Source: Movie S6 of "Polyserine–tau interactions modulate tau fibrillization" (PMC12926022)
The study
The authors use cultured cells and purified proteins to ask whether serine-rich protein domains interact with tau, and whether they affect how tau assembles into aggregates. Pinin (PNN), a protein with such a domain, is normally found in nuclear speckles but can also be present in cytoplasmic assemblies called cytoplasmic speckles.

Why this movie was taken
It follows externally added tau seeds in living cells that have PNN-positive cytoplasmic speckles. The cells are HEK293T tau biosensor cells, which express the P301S tau microtubule-binding domain fused to CFP or YFP (green). PNN carries a Halo tag labelled with a Janelia Fluor dye (magenta). Tau seeds, made in vitro from fluorescently labelled recombinant tau and sonicated, were transfected just before imaging (white). Nuclei are stained with Hoechst (blue). Single merged panel; one image every 10 min for about 16 h, starting immediately after transfection; no clock is printed. Scale bar 10 µm.

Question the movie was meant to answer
Where are the tau seeds and the PNN-positive assemblies over time, and does the distribution of the green tau reporter change, and if so when and where?

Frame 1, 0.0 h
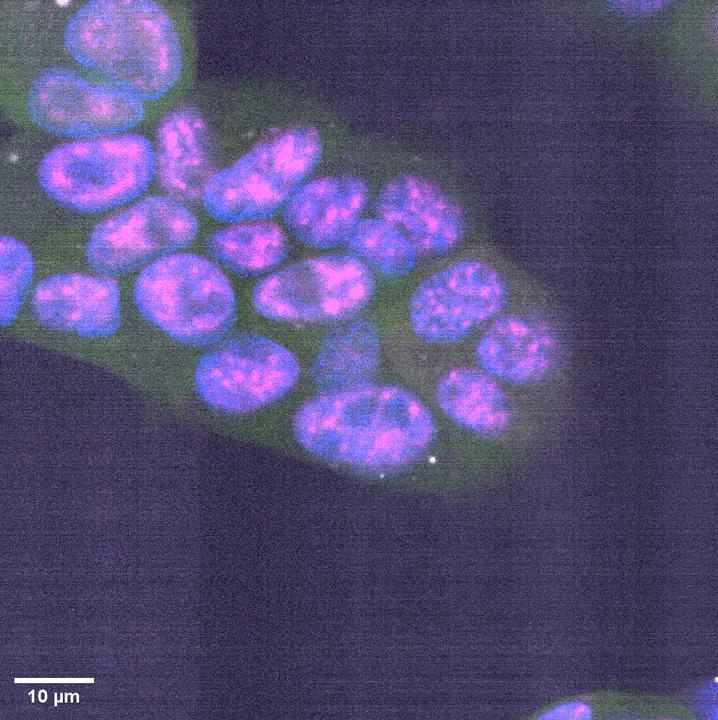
These HEK293T cells grow as a tight colony and carry a built-in aggregation sensor: the P301S tau microtubule-binding domain fused to CFP or YFP. This fragment normally stays soluble, but other work shows that a fibrillar seed reaching the cytosol can template its misfolding, pulling diffuse reporter into bright inclusions. Lipid-based transfection typically delivers seeds by endocytosis, so they must escape the vesicle before they can template anything. The experiment asks whether PNN assemblies, through their polyserine domain, mark where this conversion happens.

At the start, the reporter is in its unconverted state, spread smoothly and faintly through the cytoplasm between the nuclei, with no obvious inclusions. Halo-PNN is concentrated in irregular nuclear speckles, where it normally works with the splicing machinery, and it is sparse in rounded nuclear regions that are probably nucleoli. I cannot identify a clear cytoplasmic PNN speckle in this plane; small or out-of-focus ones could be missed. Few seeds have reached the cells: a couple of bright puncta sit at the colony's lower margin beside a large nucleus, with fainter specks elsewhere. A single plane cannot tell whether these are on the surface, in endosomes or already in the cytosol.

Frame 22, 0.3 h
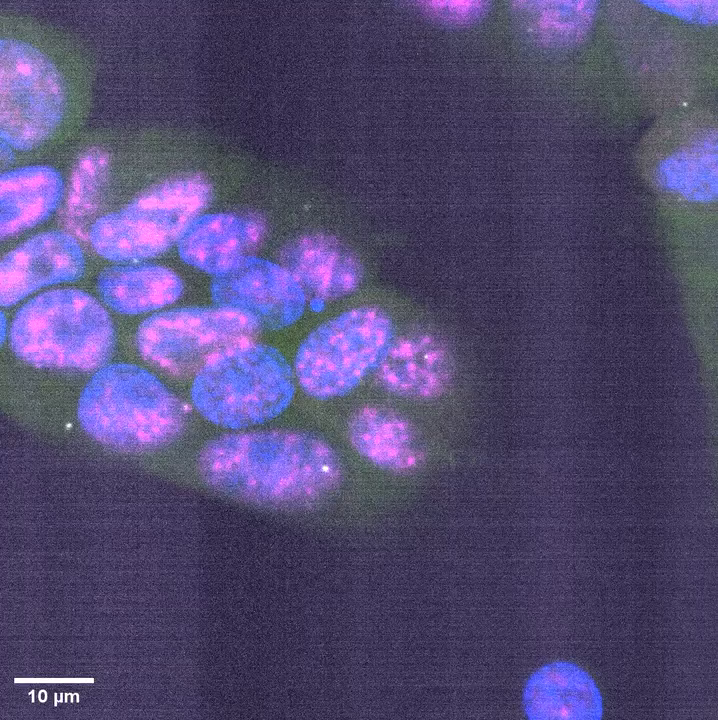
The reporter is still soluble 20 min after transfection: it fills the cytoplasm evenly with no inclusions, so no templated conversion is detectable yet. That fits with seeds still needing uptake and vesicle escape.

The first candidate cytoplasmic PNN speckle is now visible, a small Halo-PNN punctum in the gap between two nuclei that persists across two time points. It probably came into focus rather than formed, because the neighbouring nucleus sharpened at the same time. Its whitish core hints at overlapping tau seed, but a merged image cannot establish binding. Nuclear PNN remains in speckles.

Seeds stay few and punctate. One at the lower margin now overlaps the large nucleus beside it; it probably lies above or below, since nuclear entry this fast would be surprising. Another sits at the colony edge. A small Hoechst-positive body beside one nucleus is probably a micronucleus, common in this chromosomally unstable line. The colony's shared displacement is mostly stage drift, not migration.

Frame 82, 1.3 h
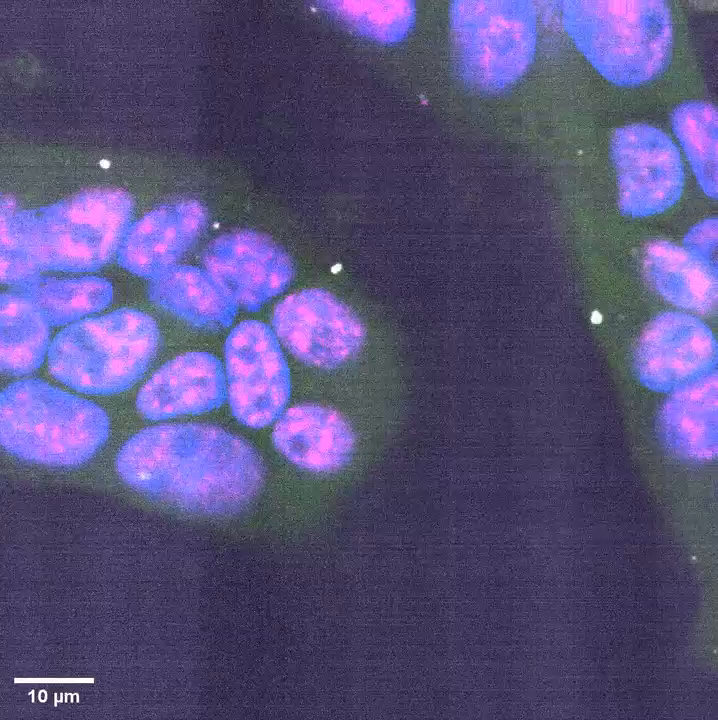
Seed delivery, rather than templating, dominates this hour. Larger tau seed clumps, probably seeds packed in transfection complexes, appear at the main colony's upper margin by 0.7 h. Two then keep nearly the same position relative to the neighbouring nuclei through 1.3 h, as expected if they have attached to cells or entered endosomes; floating particles would wander. Another clump lies at the edge of the second colony by 1.3 h. Surface and internalised seeds still cannot be told apart.

The tau reporter stays smooth in the cytoplasm, including beside these clumps, so contact with seed has not yet produced detectable conversion. Most seed may still be behind a membrane, or early assemblies may be too small to resolve.

The candidate cytoplasmic PNN speckle fades by 0.7 h and is then lost as the nuclei change in section, so loss of focus is likelier than dissolution. A small PNN-coloured punctum at the second colony's margin is a new but uncertain candidate; most PNN remains in nuclear speckles.

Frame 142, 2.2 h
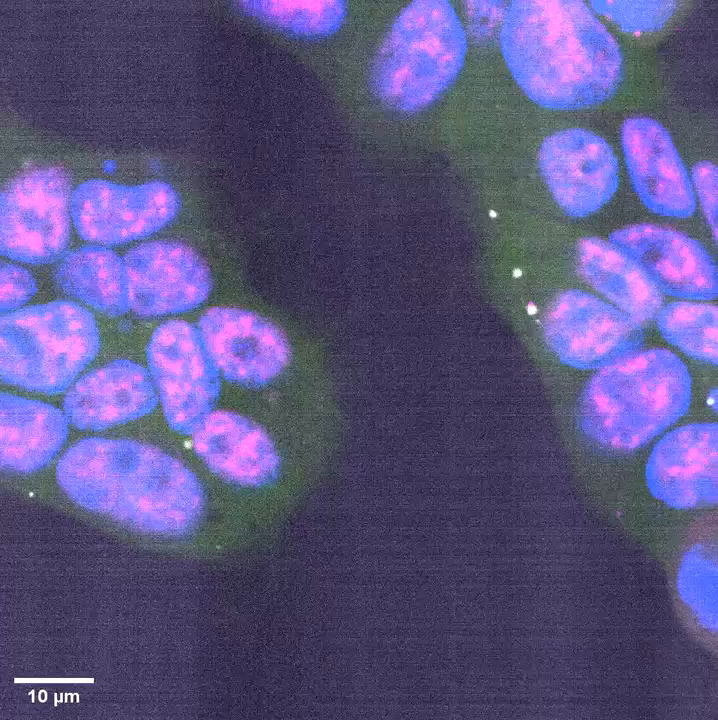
Tau seeds are now apparently reaching positions deeper inside the colonies, but none has visibly converted the reporter, which stays smooth even around the new puncta. In the main colony, a seed punctum appears at the lower margin at 1.6 h and one lies beside the large nucleus from 1.8 h, ending in the gap between nuclei at 2.2 h. If this is one particle, it is probably an endosome moving inward; at 10 min intervals it could be different seeds. The upper-margin clumps called stable earlier are lost by 2.1 h, so they may have been only loosely attached or left focus.

The second colony keeps its seed clump, now with two more puncta nearby. The clump's PNN-coloured fringe could mean association, or motion between channel exposures.

A cell entering the field shows intense Hoechst, no nuclear PNN speckles and a faint PNN-like haze in its cytoplasm. It may be mitotic, when speckles normally disassemble, or dying.

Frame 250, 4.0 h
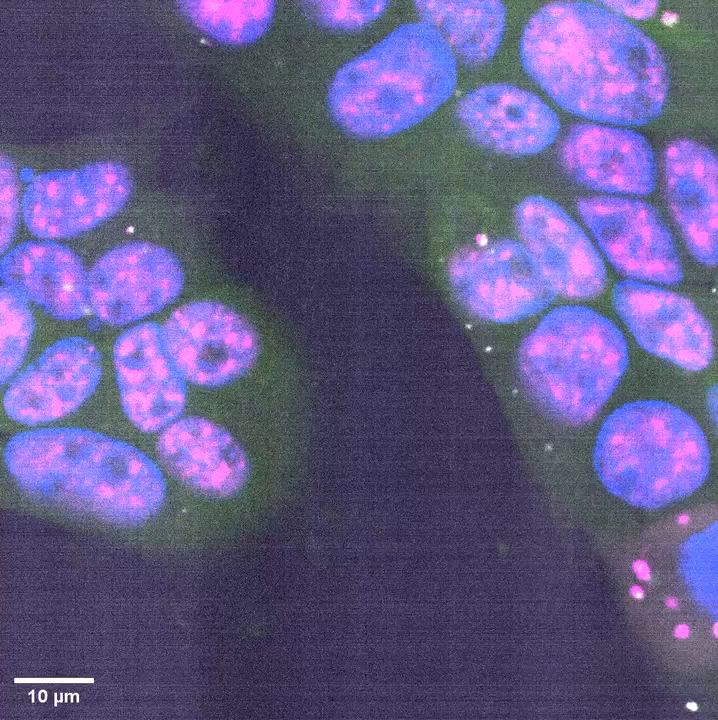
The cell at the second colony's lower edge forms rounded cytoplasmic PNN bodies: the first small ones stand out at 3.2 h and six or more by 3.4 h, where only haze was seen before. Its chromatin, compact and jagged until then, becomes smoother by 4.0 h, still lacks nuclear PNN speckles and has not fragmented, which favours mitosis nearing its end over death. In other dividing biosensor cells, speckle proteins form mitotic interchromatin granules (PMC9934293), a likely identity for these bodies. Two or three have a seed-bright core from 3.5 h, so seed probably meets PNN here, or lies above or below it.

The second colony's main seed clump stays beside the same nucleus and retains adjoining PNN signal at most time points. This strengthens the case for association over chance, though endosomal seed close to PNN remains possible. That nucleus keeps its speckles and uncondensed chromatin, so its PNN body is probably an interphase cytoplasmic speckle rather than a mitotic granule. Another mixed PNN-seed body lies near the large upper nucleus from 3.4 h. Other seeds come and go.

The tau reporter remains smooth even beside these bodies, so seed-PNN proximity precedes any detectable conversion.

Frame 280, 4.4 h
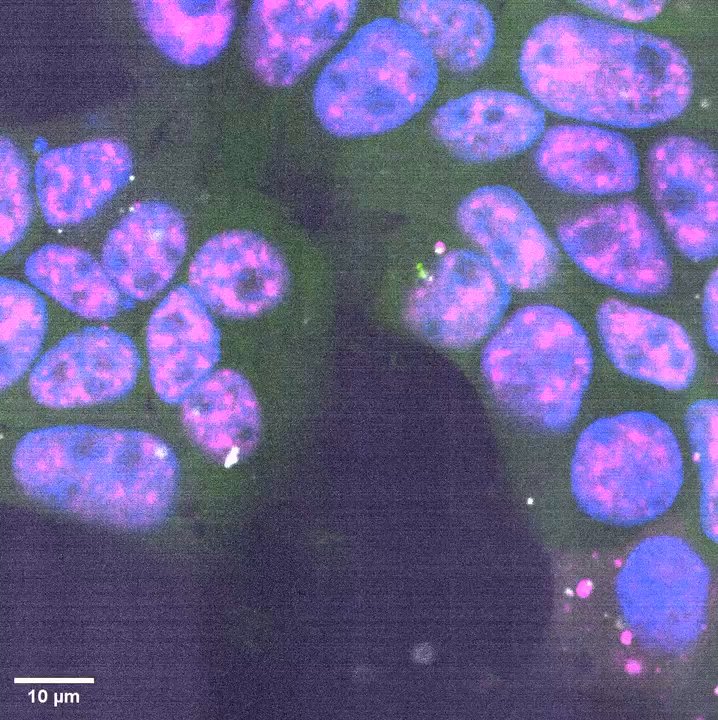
The first likely conversion of the tau reporter now appears in the second colony, beside the nucleus that has held the persistent PNN-seed clump. At 4.1-4.2 h the clump separates into two PNN bodies with seed between them, and a faint reporter tint lies against that seed; by 4.4 h a compact reporter focus about 2 µm long stands out from the smooth cytoplasm. Seeded reporter probably began assembling locally once some seed became accessible to the cytosol. The focus abuts a small seed punctum, while the rounded PNN-seed body is now 3-4 µm away. Conversion probably began at the clump before its parts separated, though focus or movement between exposures could also explain the offset.

Elsewhere the reporter stays smooth, even beside a large seed aggregate reaching the main colony at 4.3-4.4 h, so seed proximity alone is insufficient.

The lower cell's chromatin is now one smooth, oval nucleus that is still poor in PNN while its cytoplasmic bodies persist, as expected if the nuclear envelope has re-formed before PNN is reimported. No sister cell is visible, so it may lie outside the field, or the cell may have slipped out of mitosis without dividing.

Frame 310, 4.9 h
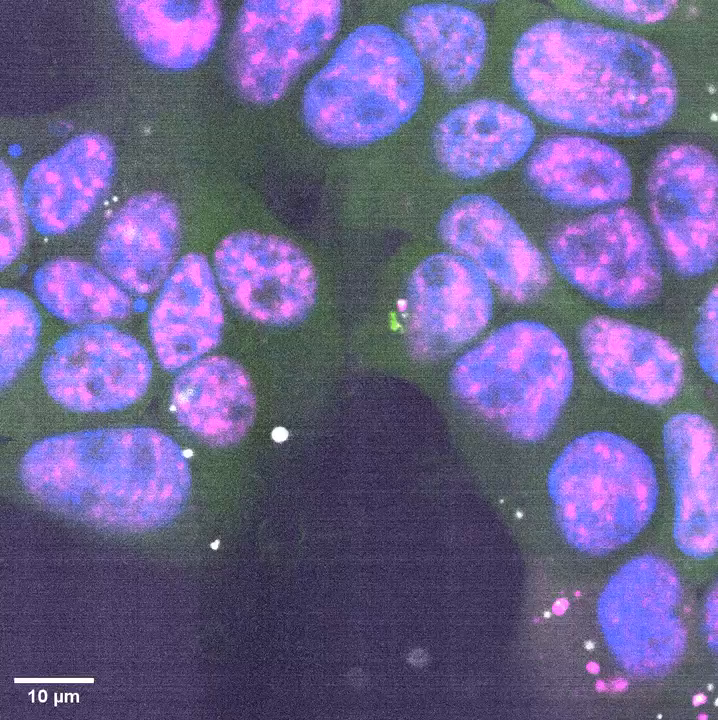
The tau reporter assembly in the second colony is growing, which strengthens the reading of true templated conversion. At 4.4 h it was a small focus; by 4.7 h it is a brighter, irregular inclusion about 2-3 µm long beside the same nucleus, and its area has roughly doubled by 4.9 h, as expected if soluble reporter is adding to templated ends or small assemblies are clustering. The PNN-seed body, separated at 4.4 h, now lies within about a micrometre of the inclusion again, so the two probably stay loosely associated. This does not show that PNN drives the growth.

Large seed bodies appear, shift or vanish in the main colony without converting nearby reporter, consistent with seed still outside cells or in vesicles.

In the lower cell, faint PNN puncta appear inside the formerly PNN-poor nucleus while cytoplasmic bodies remain. This supports mitotic exit: PNN is probably being reimported before its mitotic granules dissolve. Seeds lie beside some of these bodies, still without visible reporter inclusions.

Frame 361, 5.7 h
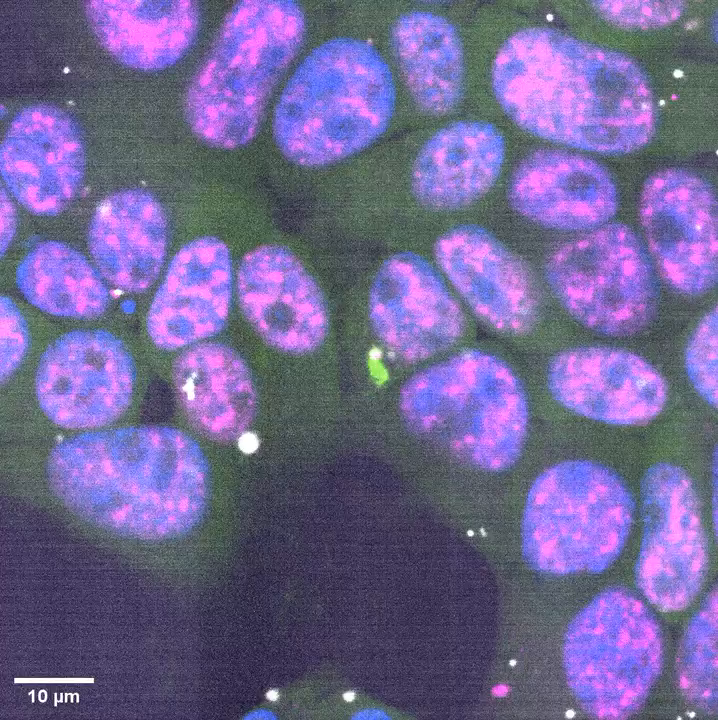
The one converting cell keeps drawing tau reporter into its inclusion. The irregular assembly becomes a denser, elongated body beside the same nucleus, growing from under 3 µm to about 4 µm and brightening most clearly after 5.3 h. This fits continued templated addition, packing of small assemblies, or both. A seed-rich body now overlaps its upper end. The body's PNN signal is harder to distinguish, but reporter and seed signals may mask it, so PNN loss cannot be concluded.

Elsewhere the reporter stays smooth, even around the seed cluster overlapping a nucleus and the large seed body in the main colony, so conversion still depends on more than seed presence.

The lower cell progressively rebuilds nuclear PNN speckles, strongly supporting PNN reimport, probably during mitotic exit. One cytoplasmic PNN body persists without reporter conversion; others moved out of view, so their dissolution is unproven. The two colonies also draw closer together, indicating real cell movement beyond any stage drift.

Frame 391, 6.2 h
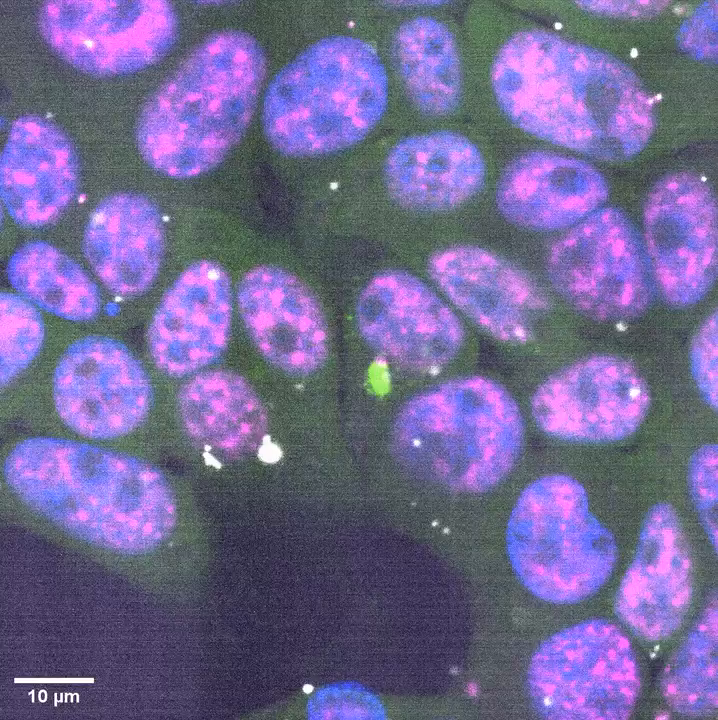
The tau reporter inclusion continues to mature in the one converting cell. It becomes a broader, more rounded body about 4-5 µm long, while reporter elsewhere stays mostly smooth. Continued templated addition and compaction of smaller assemblies could both contribute, though a change in focal section could alter its shape. A small body with PNN and seed signal is distinguishable again where the inclusion meets the nucleus, so the earlier weak PNN signal was probably masking or focus rather than loss.

In the main colony, a seed cluster that overlapped a nucleus lies at its lower edge by 6.2 h, which argues that it was above or below the nucleus. Even this large seed load has caused no visible conversion.

The lower cell's cytoplasmic PNN body dims while its nuclear speckles remain, compatible with gradual dissolution and reimport, or with focus loss. A neighbouring nucleus becomes deeply indented while its PNN stays in speckles; this could be interphase deformation or the start of prophase, which the chromatin does not yet distinguish.

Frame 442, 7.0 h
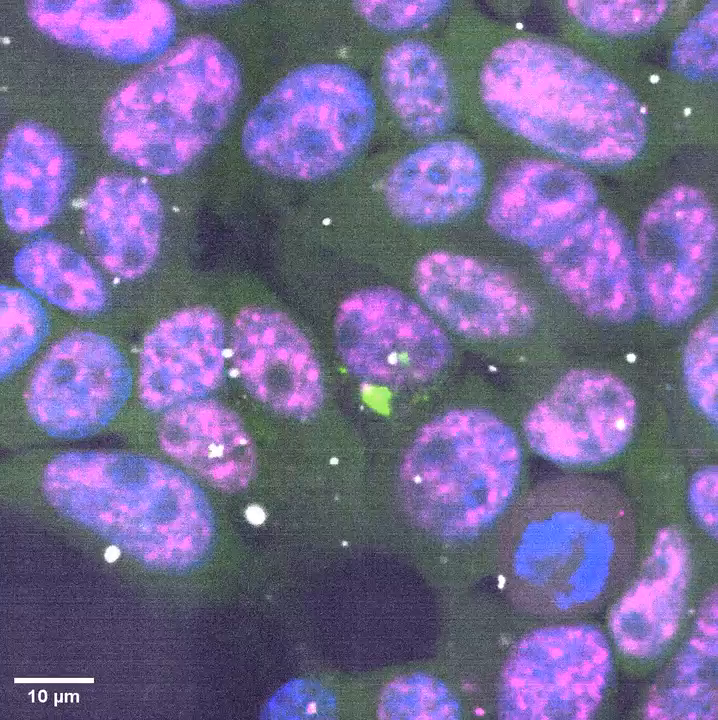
The tau-converting cell is no longer confined to one inclusion. The main body becomes more angular rather than clearly larger, staying near 11-13 µm², and the PNN-seed body still caps its side facing the nucleus. A small reporter focus at the nuclear edge, faintly present at 6.2 h, persists throughout, and fainter ones appear from 6.6 h. From 6.7 h a seed-reporter body overlaps the nucleus; by 7.0 h reporter lies beside the seed. Fragments shed from the inclusion, or separate seeding, could explain these foci. PNN involvement at the body over the nucleus cannot be judged against nuclear PNN.

The deeply indented nucleus was entering mitosis: by 6.4 h its chromatin has condensed and PNN has left its speckles for a cytoplasmic haze with a few puncta. The ring-like chromosomes to 7.0 h suggest prometaphase or an end-on metaphase plate, without anaphase.

The lower cell's cytoplasmic PNN body brightens at 6.5 h and persists, making focus likelier than dissolution. The large seed cluster overlaps a creased nucleus again without nearby conversion.

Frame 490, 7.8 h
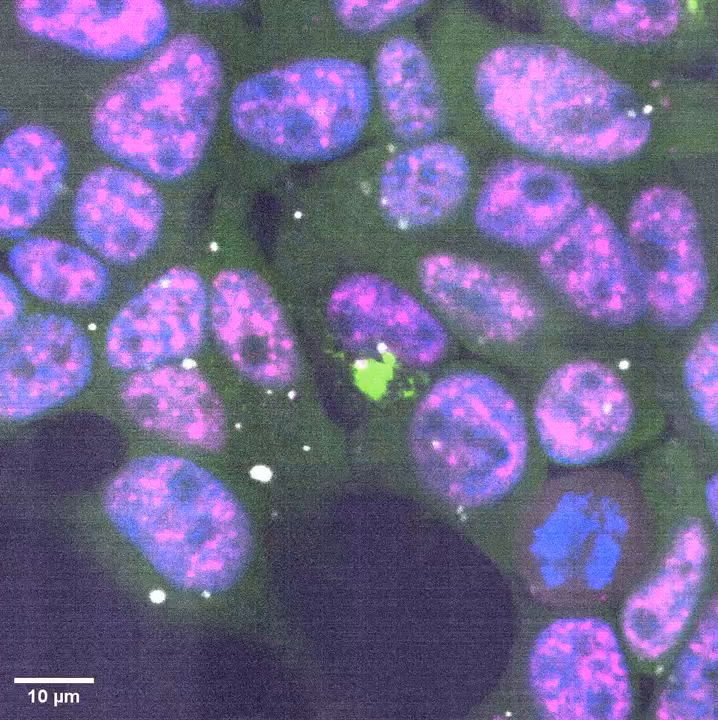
The converting cell is now both enlarging its main tau inclusion and gaining satellites. The angular body doubles in area, from about 11 to 21 µm², into a lobed mass about 6 µm across, and reporter foci multiply along both sides of the lower nuclear edge. The seed-reporter body that overlapped the nucleus now abuts the mass, so it was probably above or below the nucleus and has joined the inclusion. Templated growth, clustering and fragmentation could all contribute. The pale body at the nuclear border still shows a PNN-coloured rim around its seed core.

Bright reporter foci also appear at the upper-right edge of the field from 7.6 h, suggesting a second converting cell, though it may have drifted into view already converted.

PNN puncta lie beside seeds near the large upper nucleus without nearby conversion. The large seed cluster slides off the creased nucleus by 7.5 h, and a compact cluster, probably the same one, then sits in the gap between that nucleus and the one above. Only a faint reporter fleck lies about 3 µm from it at 7.8 h.

The mitotic cell keeps its dispersed PNN and ring-like chromosomes, now more gapped, but shows no clear anaphase more than an hour after condensation; tilt or delayed alignment could explain this.

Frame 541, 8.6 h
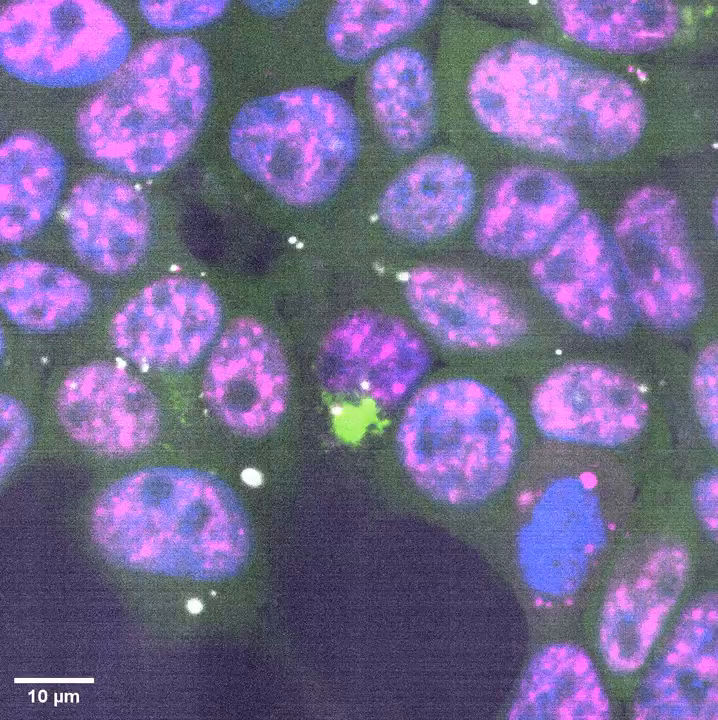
The main colony may now be starting its own tau conversion. The small reporter fleck between three nuclei gives way to a faint patch by 7.9-8.1 h, a few micrometres from a persistent seed cluster, and the patch becomes granular by 8.6 h. Many small assemblies forming at once would fit, though focus could contribute. No cytoplasmic PNN body is evident in the patch, while a PNN-seed body across the adjacent nucleus has no distinct inclusion.

In the established converting cell, the main inclusion grows further, from about 21 to 27 µm² by 8.1 h, and then levels off while right-hand satellites join it as short strands, suggesting consolidation as soluble reporter runs low. Its dark cytoplasm and nucleus fit such depletion. Reporter foci persist at the upper-right edge, and a thin PNN-coloured streak now lies along that cell's nucleus.

The mitotic cell's chromosomes compact by 8.3 h and dispersed PNN condenses into peripheral cytoplasmic bodies, fewer but larger by 8.6 h, probably mitotic interchromatin granules that are fusing. This supports a mitotic origin for the earlier lower cell's bodies. One chromatin mass remains, so anaphase seen end-on or slippage is unresolved.

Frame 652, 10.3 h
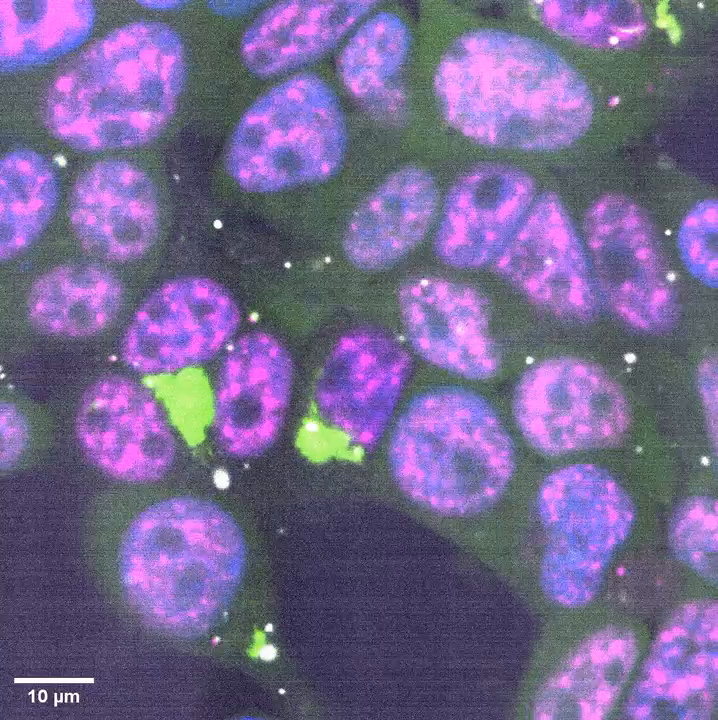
Templated conversion is now spreading through the colony as separate, fast events. Between the three main-colony nuclei, the granular reporter patch becomes a mesh by 9.2 h and a solid inclusion about 10 µm long by 9.5-9.7 h, its bright area rising from about 3 to 50 µm² in under an hour. Seed touches the mesh's upper corner from 9.1 h and then stays embedded there. Reporter haze fades over all three nuclei but not over an unconverted neighbour, suggesting the soluble pool is being consumed, perhaps in a shared, multinucleate cytoplasm. Many small assemblies merging fits better than growth from one focus. No cytoplasmic PNN body is distinct there, though bright reporter could mask one.

Below the large lower nucleus, reporter appears directly on a seed clump from 9.1 h and grows to about 4 µm by 10.3 h, so some long-silent seed becomes competent late. A thin PNN-coloured rim flanks that seed at 9.2-9.9 h; it could be PNN, or seed moving between channel exposures. The upper-right inclusion also brightens or enters focus, and the streak along its nucleus turns paler.

The mitotic cell regains nuclear PNN puncta from 9.2 h in one lobed nucleus. Beside it lies cytoplasm with lasting PNN haze and puncta but no visible nucleus: slippage, unequal division, or a sister nucleus out of plane could explain this. A PNN body with a seed core stays against the lobed nucleus from 8.8 h without a reporter inclusion.

